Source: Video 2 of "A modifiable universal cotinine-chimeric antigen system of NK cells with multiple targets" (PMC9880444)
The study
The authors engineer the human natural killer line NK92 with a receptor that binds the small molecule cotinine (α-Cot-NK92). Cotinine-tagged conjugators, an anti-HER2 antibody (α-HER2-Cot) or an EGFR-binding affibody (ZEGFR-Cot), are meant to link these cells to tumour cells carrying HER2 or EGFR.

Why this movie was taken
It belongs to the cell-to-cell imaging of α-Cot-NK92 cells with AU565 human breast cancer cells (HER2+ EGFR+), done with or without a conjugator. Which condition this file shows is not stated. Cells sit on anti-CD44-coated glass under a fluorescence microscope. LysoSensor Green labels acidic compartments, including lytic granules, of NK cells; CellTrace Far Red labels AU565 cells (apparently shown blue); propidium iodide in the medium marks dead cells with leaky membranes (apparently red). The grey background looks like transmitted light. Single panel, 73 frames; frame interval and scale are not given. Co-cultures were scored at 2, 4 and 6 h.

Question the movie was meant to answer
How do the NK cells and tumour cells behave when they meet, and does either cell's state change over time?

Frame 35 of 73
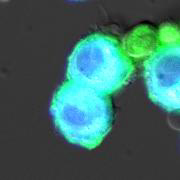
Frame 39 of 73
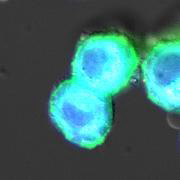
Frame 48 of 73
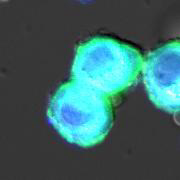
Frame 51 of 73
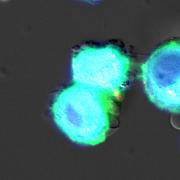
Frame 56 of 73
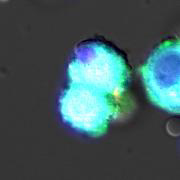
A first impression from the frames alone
The NK cell may not have left before the killing: a LysoSensor-rich sheet lies along the upper tumour cell, and similar material appears in the notch just before collapse. Frames: the NK cell rounds beside the upper cell at 35 and is lost from focus after 38-39. Over 38-48 the upper cell has a thick LysoSensor-rich, CellTrace-poor crescent. At about 42-46 a greyer band separates it from the bright cytoplasm, like a second contour. LysoSensor-rich material shows at the notch edge at about 46-50, the upper nuclear area is gone at 50, and a rounded NK-like body sits in the notch at 54. My notes read the crescent as tumour edge, because a thinner one exists from frame 1. Inference: during the apparent NK-free interval a flattened NK cell could have been wrapped over or squeezed under the target, delivering a hit out of the focal plane. A spread tumour lamella lifted by tension toward the third cell is the main alternative.

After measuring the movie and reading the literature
Killer cell probably beside its target before death
In one movie, material coloured like a natural killer cell fills the groove between two breast cancer cells about two frames before the first collapses, so the killer had probably not simply left; the green crescent first suspected of being the hidden cell looks more like the cancer cell's own edge.

The tests that would settle this, z-sections and an NK-specific label, cannot be run. Everything below is one event in one widefield movie.

The question is whether the killer cell had really gone when the upper tumour cell died. The first reader suspected that a green crescent was a flattened NK cell. The crescent is a poor witness. Its LysoSensor is high from frame 20, with NK cells mostly in view there, and fades after 39. Its pixels keep CellTrace, which the visible NK almost lacks, and tumour rims become LysoSensor-rich on the third cell too. A stretched tumour edge is the better reading. Against that, it still holds more NK-coloured pixels than the tumour-rim false-positive maximum in most frames at 40-48, so overlying NK membrane is not excluded.

The notch is stronger. NK-coloured pixels stay at or below 68 in 34 of 34 frames from 12 to 45, then reach 228-359 at 48-51, as when known NK cells sat there at frames 4 and 11 (335, 574). Four other edges show no such rise. Colour matches the known NK cells and is unlike the later tumour bleb. The upper nucleus is lost at 50, the lower at 52, and a round granular green body is there at 54. The lead is thus about two frames. At 46-47 the signal lies within what a tumour edge gives, so I withdraw the earlier onset.

Was it the same NK cell? A blurred body moves round the top of the upper cell at 36-43, with shadow to 44-46, so the supposed NK-free interval is not wholly free. Its path then breaks until 48. The upper nucleus does become greener, but that step is not tied to the blur's passage, so I no longer count it as support. Video 3 shows an NK going out of focus over a tumour cell and returning before that cell blebs, and Video 4 an overlap before death: 2 of 3 for the general behaviour, 0 of 3 for the notch event. A second NK landing remains a serious rival.

What is seen: a defocused body, then NK-coloured notch material before collapse. What is untested: identity, path and cause of death; delayed killing from earlier contacts fits too.

The supplement's thumbnails identify this movie as α-Cot-NK without conjugator. Figure 4 scores steps A-E and calls the last 'stable or detached' without mentioning focus. A near-identical NK-92MI study already warns that z-movement hides conjugates. This is a caution about scoring detachment, not a new mechanism.

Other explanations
1. The first NK left and a second landed in the notch around frame 48: about 30%. For: at least two NK cells near the gap at 33-36 and a defocused smear at upper right at 49. Against: background outside the notch shows no green body approaching at 33-51; an approach from above would be missed.
2. Notch material is a tumour bleb or squeezed cytoplasm: about 15%. For: clear domes at 48 and 51, orange PI-like speck from 51. Against: the definite tumour bleb at 56-60 is RGB about 88-123, 88-100, 191-204, with 0 NK-coloured px, and the notch has 0 bleb-coloured px at 44-55. LysoSensor-rich tumour edge, rather than bleb, remains possible.
3. The crescent is a flattened NK sheet: about 20%. For: double contour and counts above the tumour-rim maximum in most frames at 40-48. Against: CellTrace retained, fade, present from frame 20. NK membrane over a thin tumour edge cannot be excluded in widefield.
4. Delayed death from earlier visible contacts (frames 3-35), with no causal role for the notch contact: about 30%; not separable in this movie.
5. Display artefact: under 5% for the notch at 48-51.

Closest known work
Nearest: PMC5562680 (opened), NK-92MI with MCF7 breast cancer cells: interactions 'could have frequent z-direction movement, which made it difficult to identify all NK cell-target cell conjugations'. Same limitation, very similar system. Left as new: one worked example where NK-coloured material is seen at the target just before collapse after an apparent absence.
PMC8410835 (opened): T cells kill solid-tumour cells by additive sublethal hits; only cells that stayed in focus were used for serial-killing counts, and death was counted up to 3 h after detachment. Supports rival 4.
PMC1828617 (opened): serial contacts and killing by single NK cells.
PMC3464457 (opened): microwell NK imaging; no over/under contact in passages read.

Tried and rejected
Nuclear haze as proof of an NK overhead: rejected, since the step is split-insensitive. Notch signal at frames 46-47 as NK onset: rejected, within tumour-rim false positives. My first statement that the supplement does not give the condition: wrong; the page image does. Rim width at 0 degrees ran into the third cell; watershed tracking failed. Cytoplasmic ratios saturate. After frame 50 PI and brighter transmitted signal contaminate R, so notch values at 52-55 were not used as NK evidence. One search for cells passing over or under targets returned nothing relevant.

